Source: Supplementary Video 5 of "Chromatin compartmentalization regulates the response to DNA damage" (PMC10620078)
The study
The authors use human DIvA cells (derived from U2OS), in which adding hydroxytamoxifen (OHT) lets the AsiSI enzyme cut DNA at many known sites, and study how the damaged chromatin is organized in the nucleus.

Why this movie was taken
It is one of six example live recordings of 53BP1–GFP DIvA cells after break induction. 53BP1 is a repair protein that accumulates on chromatin around double-strand breaks, so bright grey-white signal marks 53BP1–GFP foci. Imaging is 3D super-resolution random illumination microscopy (RIM), corrected for bleaching and drift. One panel shows a 3D rendering of a small cropped nuclear volume (about 6 × 5 × 3.5 µm) in a white wireframe box, with axes in micrometres (X red, Y green, Z blue). Volumes are 40 s apart for 40 min (60 frames); no clock is printed. The time after OHT at which this recording starts is not stated for this file.

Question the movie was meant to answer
How do the number, position and shape of 53BP1–GFP foci behave over time in a living nucleus with DNA breaks?

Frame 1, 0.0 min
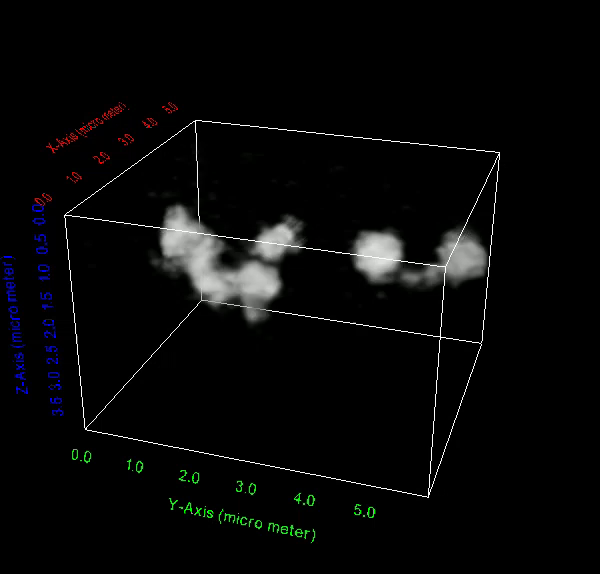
These foci are stretches of broken chromatin coated with the repair protein 53BP1 inside a living human nucleus. OHT sends AsiSI into the nucleus, where it cuts its recognition sites. From other work, ATM then phosphorylates H2AX over up to a megabase around each break, MDC1 recruits RNF8 and RNF168, and 53BP1 binds nucleosomes carrying both H2AK15 ubiquitin and H4K20 methylation. There it restrains end resection and oligomerizes, so a focus reports a whole damaged domain rather than the DNA ends. The recording asks whether these domains stay put, change shape, or meet and merge.

The response is already established: 53BP1 is concentrated in dense bodies, with little signal in the chromatin between them. One assembly is a curved chain of joined lobes with a short tail, and a smaller focus sits just across a narrow gap from its end lobe. Farther away lies a compact, rounded focus about 0.8 µm wide, and beyond it a second one, with faint 53BP1 signal stretching between them. The lobed chain probably holds several damaged domains already in contact, but a single domain with uneven 53BP1 loading could look similar. The narrow gap and the faint bridge are places where fusion or separation could show up.

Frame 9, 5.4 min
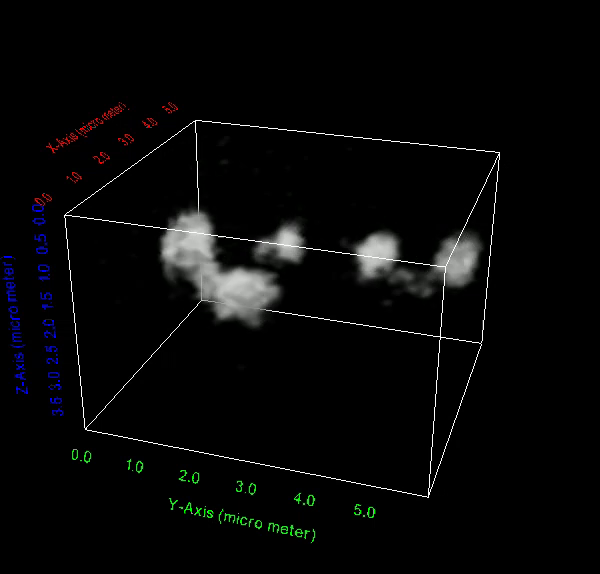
The damaged chromatin in the chain is regrouping while staying connected. Its 53BP1 gathers into two bulky bodies: the upper end rounds up over the first 2 to 3 min, leaving a narrower neck. The lower lobes are still distinguishable at 4.7 min but form one broad, ragged body a little over 1 µm across by 5.4 min. That last step rests on a single volume, so it could still reverse.

In other work, 53BP1 foci are reported to fuse often and split rarely, which is taken as droplet-like behaviour (PMC12461648), so cohesion between 53BP1-coated domains probably draws neighbouring lobes together. The irregular outlines and persistent neck suggest that the underlying chromatin fibre limits full rounding, though 53BP1 exchange without chromatin movement could also reshape the signal.

The small neighbouring focus changes shape between volumes and grazes the chain's end lobe at 4.1 min through a dim link about a third as bright as either body. The gap is open again at 4.7 min, so this brush, or overlap in depth, does not become fusion. The two compact foci largely hold their places, with patchy 53BP1 still between them, so proximity alone has not led to merging over these minutes.

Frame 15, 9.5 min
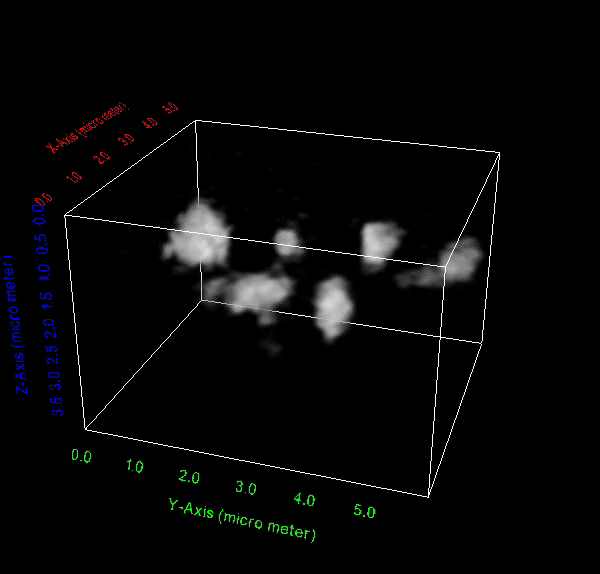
The nucleus assembles a new 53BP1 domain while the lobed chain comes apart. Beside the chain's lower body, where there was no focus at 6.1 min, a faint patch appears at 6.8 min, is compact by 7.5 min, and grows to about 1 µm long by 9.5 min. Brightening and enlarging nearly in place suggests 53BP1 loading onto newly ubiquitinated chromatin, possibly at a fresh AsiSI cut and strengthened by 53BP1 self-association. A focus entering through a face of the cropped volume could look similar.

The chain's neck thins from 6.8 min, frays around 8.1 min and shows no clear link by 9.5 min. The upper body stays bulky, but the lower one has stretched out, so its earlier rounding did not last. Contact between domains therefore seems reversible, perhaps because chromatin motion pulls them apart, though 53BP1 loss from the neck would also fit.

The small neighbour shrinks without fusing, and the patchy bridge becomes a streak attached to the farthest focus.

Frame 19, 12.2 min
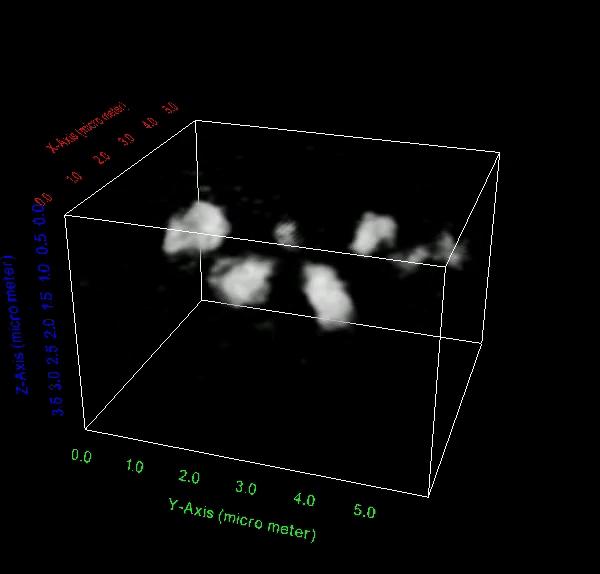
The newest 53BP1 domain is consolidating into one of the nucleus's most prominent assemblies. It persists through every volume, broadens and brightens, and swings from upright to slanted by 11.5 to 12.2 min. Continued 53BP1 loading probably drives the growth, while motion of the underlying chromatin could turn it. Its persistence rules out a brief flicker, but not entry from outside the crop.

The chain's two halves now behave as separate domains. No clear link re-forms, although they remain close neighbours. The stretched lower body shows two lobes at 10.8 min, then draws into a compact mass by 12.2 min, so cohesion within a domain can regather 53BP1 without rejoining the upper body. That upper body extends a side lobe and loses its peak.

The farthest focus loses more than half its signal and fragments in the single step to 12.2 min, suggesting 53BP1 loss or dispersal. The other domains shift together by about 0.15 µm away from the nearby end of the crop in that step, so exit through that face is less likely, though another face cannot be excluded. The small neighbour dims, but it has flickered before, so this need not mean repair.

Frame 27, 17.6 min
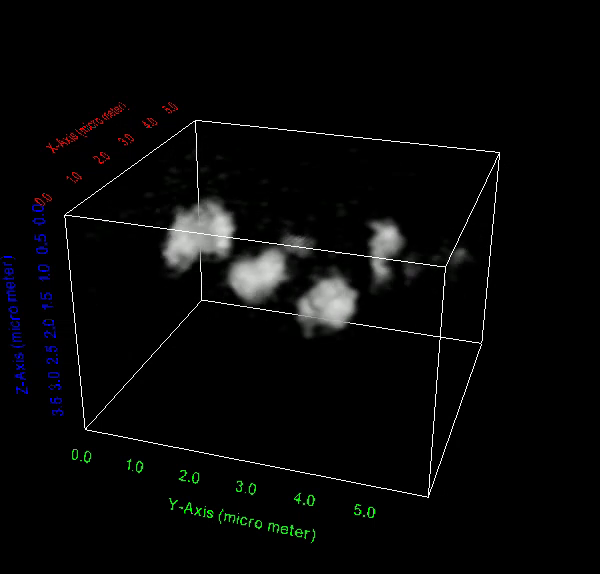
The nucleus is now keeping three large 53BP1 domains separate while the weakest ones lose signal. The newest domain changes from a slanted rod to a rounder, knobbly body about 1 µm across. It puts out a side lobe from 14.9 min, which is nearly distinct at 16.9 min and drawn in by 17.6 min. Cohesion among 53BP1 molecules probably regathers the domain, while moving chromatin keeps its surface uneven.

The chain's former halves graze at 13.6 min, with a dim bridge about a third as bright as either body, then stay apart. Touching, or overlap in depth, is therefore not enough to rejoin them. The lower one compacts after 14.2 min, then becomes heart-shaped, while the upper one broadens and develops a cleft.

The small neighbour swells from 12.9 to 14.2 min, then fades to a faint smear, and the farthest focus nearly disappears. The large domains dim together by only about 10%, so general bleaching is unlikely to explain such losses; local 53BP1 release fits, perhaps as ubiquitin marks are removed, but movement out of the crop could explain the farthest focus. The lower body's new lobe points toward the small neighbour, but no merger is resolved.

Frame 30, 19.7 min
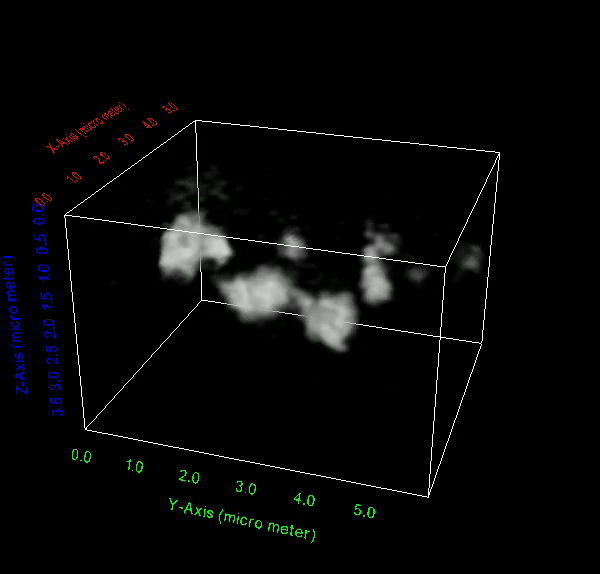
Two large 53BP1 domains make their first apparent contact. The chain's former lower body draws in the lobe that pointed at the small neighbour, then lengthens in the other direction. By 19.7 min a thin 53BP1 strand joins it to the newest domain. The gap was still open at 19.0 min, so the strand formed within about 40 s. Chromatin motion probably brought the domain edges close enough for 53BP1 to bridge them, but the strand rests on one volume, and overlap in depth could mimic it. Both bodies keep their own outlines, so this is contact rather than completed fusion. The upper body stays cleft and separate.

The small neighbour regathers from a smear into a compact focus, so its earlier fading was not lasting loss or repair. In the nearer compact focus, 53BP1 concentrates in the lower part while the upper frays, suggesting redistribution within one domain. The large domains shift slightly in the same direction, perhaps from whole-nucleus movement or residual drift.

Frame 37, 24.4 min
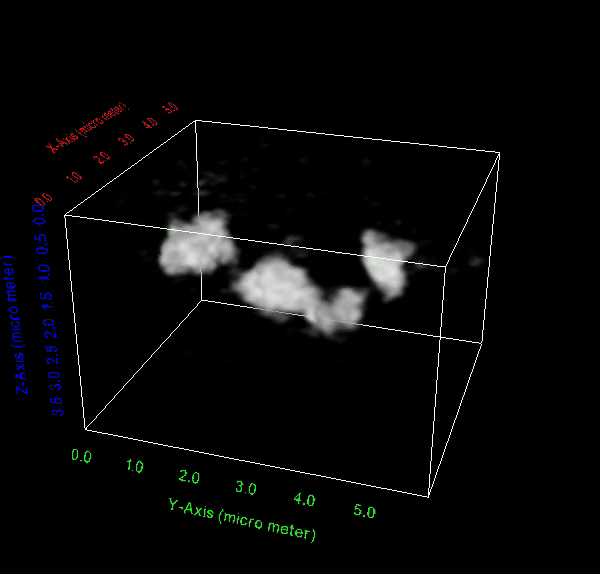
Two damaged domains are now coalescing: the strand seen at 19.7 min persists and widens into a broad neck by 21.7 to 23.1 min, making depth overlap a less likely explanation. The larger partner, nearer the upper body, becomes bulkier and brighter, while the smaller one shrinks and turns an arm toward the nearer compact focus. 53BP1, perhaps with its chromatin, may be redistributing into the larger partner, but 53BP1 loading in one and loss in the other would fit too. Their outlines remain distinct, so fusion is partial, probably because the chromatin resists rapid rounding.

The small neighbour stretches toward the larger partner at 20.3 to 21.0 min, then fades almost completely by 24.4 min. Absorption is possible, but local 53BP1 release fits as well. The nearer compact focus gains a side lobe at 21.0 to 21.7 min and incorporates it into a brighter wedge by 24.4 min, suggesting cohesion at a smaller scale. The upper body closes much of its cleft but stays separate.

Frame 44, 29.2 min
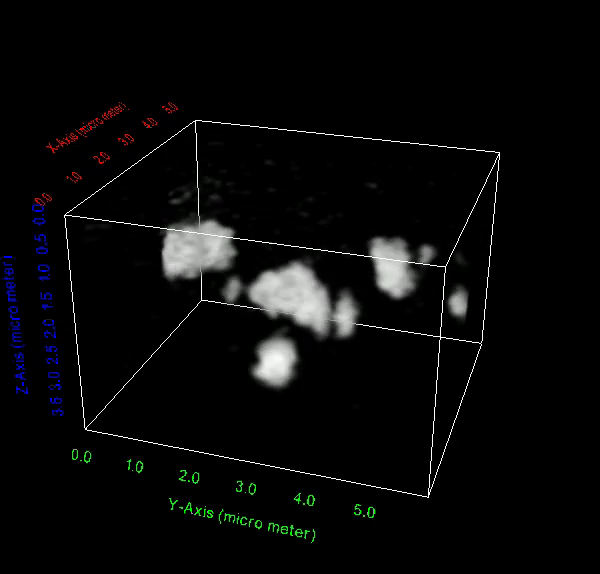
The nucleus is undoing the partial fusion while a new 53BP1 domain forms. The neck between the two partners is still broad at 25.8 min, but a dark gap begins to open by 27.1 min and is clear by 29.2 min, though only about 0.1 µm wide. The smaller partner, briefly rounded, shrinks to a sliver, while the larger stays bulky and keeps a tail beside it. The contact was therefore largely reversible. Some 53BP1 may have passed to the larger domain, but release from the smaller one fits as well; chromatin tension probably helped separate them. The larger partner also sheds a small fragment toward the upper body, and the nearer compact focus lets go of the side lobe it had drawn in.

Below the larger partner, a focus absent at 25.8 min is a dim speck at 26.4 min and distinct at 27.1 min, then broadens to become the brightest body by 28.5 min. Rapid 53BP1 loading on newly marked chromatin is plausible, perhaps at a fresh or recurrent AsiSI cut, but entry through a crop face is possible.

At 28.5 min another focus emerges, cut flat by the end face of the crop. It lies roughly 0.8 µm from the farthest focus's last faint trace, so it is probably a separate domain moving into view; it does not show that the farthest one has returned.

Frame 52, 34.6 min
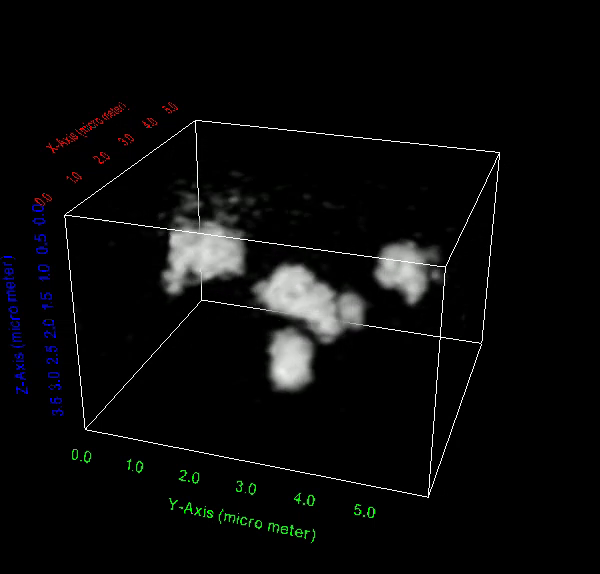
The damaged domains that had just separated stay pressed close, and the nucleus narrows and widens the seam between them. The smaller partner leans on the larger one's base at 31.2 min, is somewhat clearer of it at 32.5 min, then rounds up against its tail by 34.6 min, with a dim seam still visible. Such shifting contact fits tethered chromatin jostling within reach, with 53BP1 cohesion too weak to fuse it, but the seam is so narrow that touching and merely lying close are hard to tell apart. The fragment shed toward the upper body regains a dim link by 31.2 min and is no longer distinct by 34.6 min, through reabsorption or 53BP1 loss.

The newest domain persists, enlarges and elongates toward the larger partner, but a dark gap remains. Its bright core evens out, suggesting 53BP1 spreading across the domain. The upper body extends a leg from 32.5 min.

The focus at the crop face enlarges until 31.2 min, then is progressively cut off and gone by 34.6 min. Most domains shift that way too, so exit is likelier than repair. The simultaneous banding of foci at 31.9 min is an acquisition disturbance, not fragmentation.

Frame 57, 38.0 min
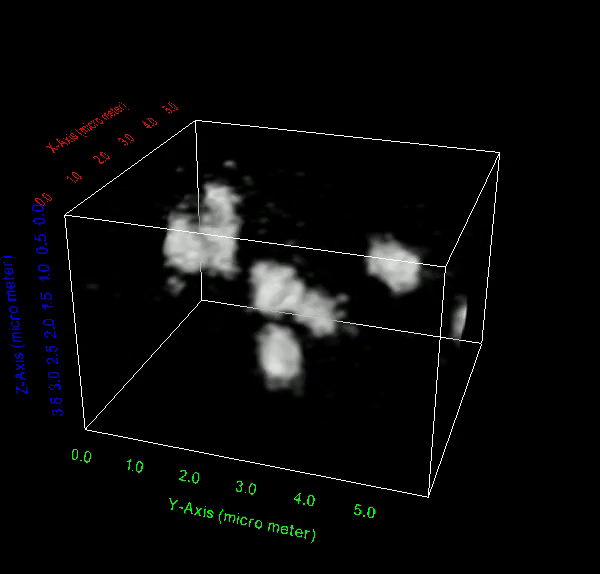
The nucleus is building a patch of 53BP1 onto the upper body while the smaller partner loses its identity. Above the upper body, where faint speckle had been thickening, a compact focus stands out at 37.3 min with a dim link below it, and a bright column joins it to the body at 38.0 min. Local 53BP1 loading followed by cohesion is plausible, but entry from outside the crop or overlap in depth could mimic it, and the bright column rests on one volume. The body's leg meanwhile fades to a detached remnant.

The smaller partner dims against the larger one's tail and is only a ragged spur by 35.9 min, consistent with absorption or 53BP1 release. The larger partner does not round up; by 38.0 min it is waisted into two lobes, probably reflecting distinct chromatin segments inside it. The newest domain tilts and reshapes but stays separate.

The focus at the crop face returns from 35.3 min, supporting its exit over repair; most domains have since shifted back from that side.

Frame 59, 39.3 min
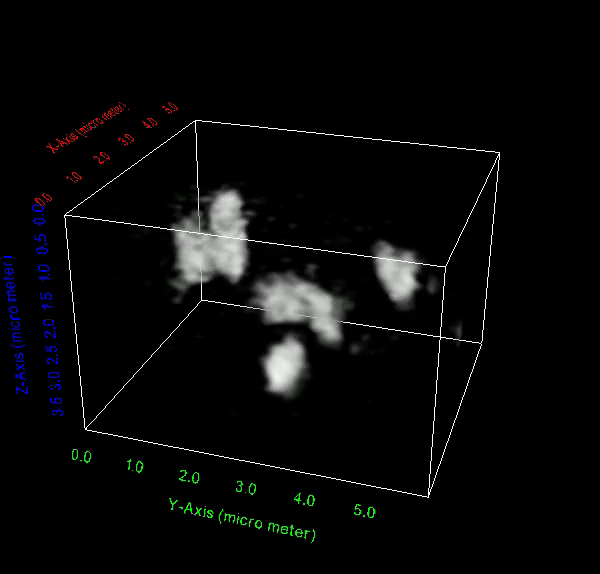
The nucleus keeps the recruited 53BP1 patch joined to the upper body: the column persists in all three volumes and thickens into a stout rod by 39.3 min, so a chance overlap in one volume is less likely. The leg remnant I called detached reconnects at 38.6 min and leaves only a short tail.

In the larger partner, the waist stretches into a thin arch at 38.6 min, then refills into one curved body within 40 s. Chromatin motion probably pulls its segments apart while 53BP1 cohesion regathers them, though fast 53BP1 exchange could also refill the neck; in other work, about half the 53BP1 in compact foci is replaced within a minute (PMC12461648). The newest domain nearly touches this body at 38.6 min, then stands clear, compact and brighter.

The focus at the crop face fades to a trace as most domains shift that way, again fitting exit rather than repair.

Over the recording, damaged domains kept appearing, touching, partly fusing and separating, more like tethered, cohesive chromatin than freely coalescing droplets.

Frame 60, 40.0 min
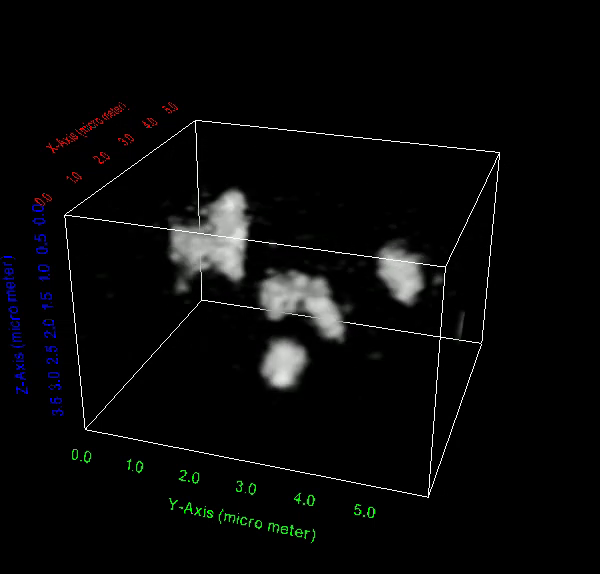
The nucleus ends the recording with its damaged domains still separate and still changing shape, and no new contact forms in this last 40 s. The newest domain draws in the peak that pointed at the larger partner and becomes rounder, with its bright 53BP1 core spread more evenly. Cohesion within the domain could do this, though 53BP1 exchange would look similar.

The larger partner, filled in at 39.3 min, is notched underneath again and divides into a knobbly lobe and a slanted arm joined across the top. Its refilling was therefore brief, which fits distinct chromatin segments that 53BP1 holds together without blending them. A change this small is within its usual volume-to-volume variation.

The recruited patch stays joined to the upper body on a broader base, now over four volumes, making lasting contact more convincing, though not proof that the chromatin has mixed. The focus at the crop face persists only as a flat sliver, so its repair cannot be judged.

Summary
In this nucleus, AsiSI breaks become chromatin domains coated with 53BP1, recruited in other work by H2AX phosphorylation and RNF168 ubiquitination (PMC7666136). The domains are already established at 0 min: a lobed chain, a small neighbour and two compact foci. The chain gathers into two bodies by 5.4 min and separates by 9.5 min, while a new domain appears at 6.8 min and grows. The chain's lower body touches that domain at 19.7 min, and a broad neck joins them by about 23 min. The neck opens between 27.1 and 29.2 min, leaving a seam about 0.1 µm wide that partly fills again at 31.2 and 34.6 min, and the smaller partner is only a spur by 35.9 min. A further domain appears below them by 27.1 min and lasts to the end. From 38.0 min the upper body stays joined to a recruited patch. Probably 53BP1 cohesion gathers signal while tethered, moving chromatin deforms and separates it.

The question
The movie answers partly. Number changes little overall but turns over: about four main bodies at 0.0 min, more at 12.2 min after the chain splits and a focus appears, fewer at 24.4 min as two join, and about four again at 40.0 min. Most persistent foci keep their neighbourhoods, with short local movements and some shared drift. Shape is the most changeable: foci round up, stretch, notch and regather between volumes (38.6 to 40.0 min). Most brushes between neighbours are brief (4.1 and 13.6 min), and even the long contact from 19.7 min largely reverses. The small crop, unlabelled DNA and 40 s interval leave entry or exit, chromatin movement and repair unresolved. One focus at the end face comes and goes with shared drift, and nothing shows it is the farthest focus that faded earlier. One crop cannot give nucleus-wide counts.

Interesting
1. Two domains share a broad neck for about 6 min, then part without rounding into one. Chromatin tethering may oppose 53BP1 cohesion; other work reports 53BP1 foci fusing often and splitting rarely (PMC12461648). I am fairly confident that the neck opened, less of the cause. Labelling individual AsiSI loci and comparing oligomerization-deficient 53BP1 would test whether the DNA follows the signal.

2. The lower domain goes from absent (25.8 min) to prominent (28.5 min) in under 3 min. This could be fresh or repeated cutting, or entry through a crop face; confidence is low to moderate. Whole-nucleus imaging with an MDC1 reporter, plus rapid AsiSI degradation, would separate these.

3. Faint 53BP1 speckle lies above the upper body on and off, and thickens from about 33 min before a patch condenses there at 37.3 min. It might be weakly marked chromatin seeding a focus, but similar speckle sits above the bulkiest foci in another recording of this series, so reconstruction noise is a real alternative; confidence is low. Comparing undamaged nuclei, and tracking speckle alongside a ubiquitinated-H2A reporter, would test this.

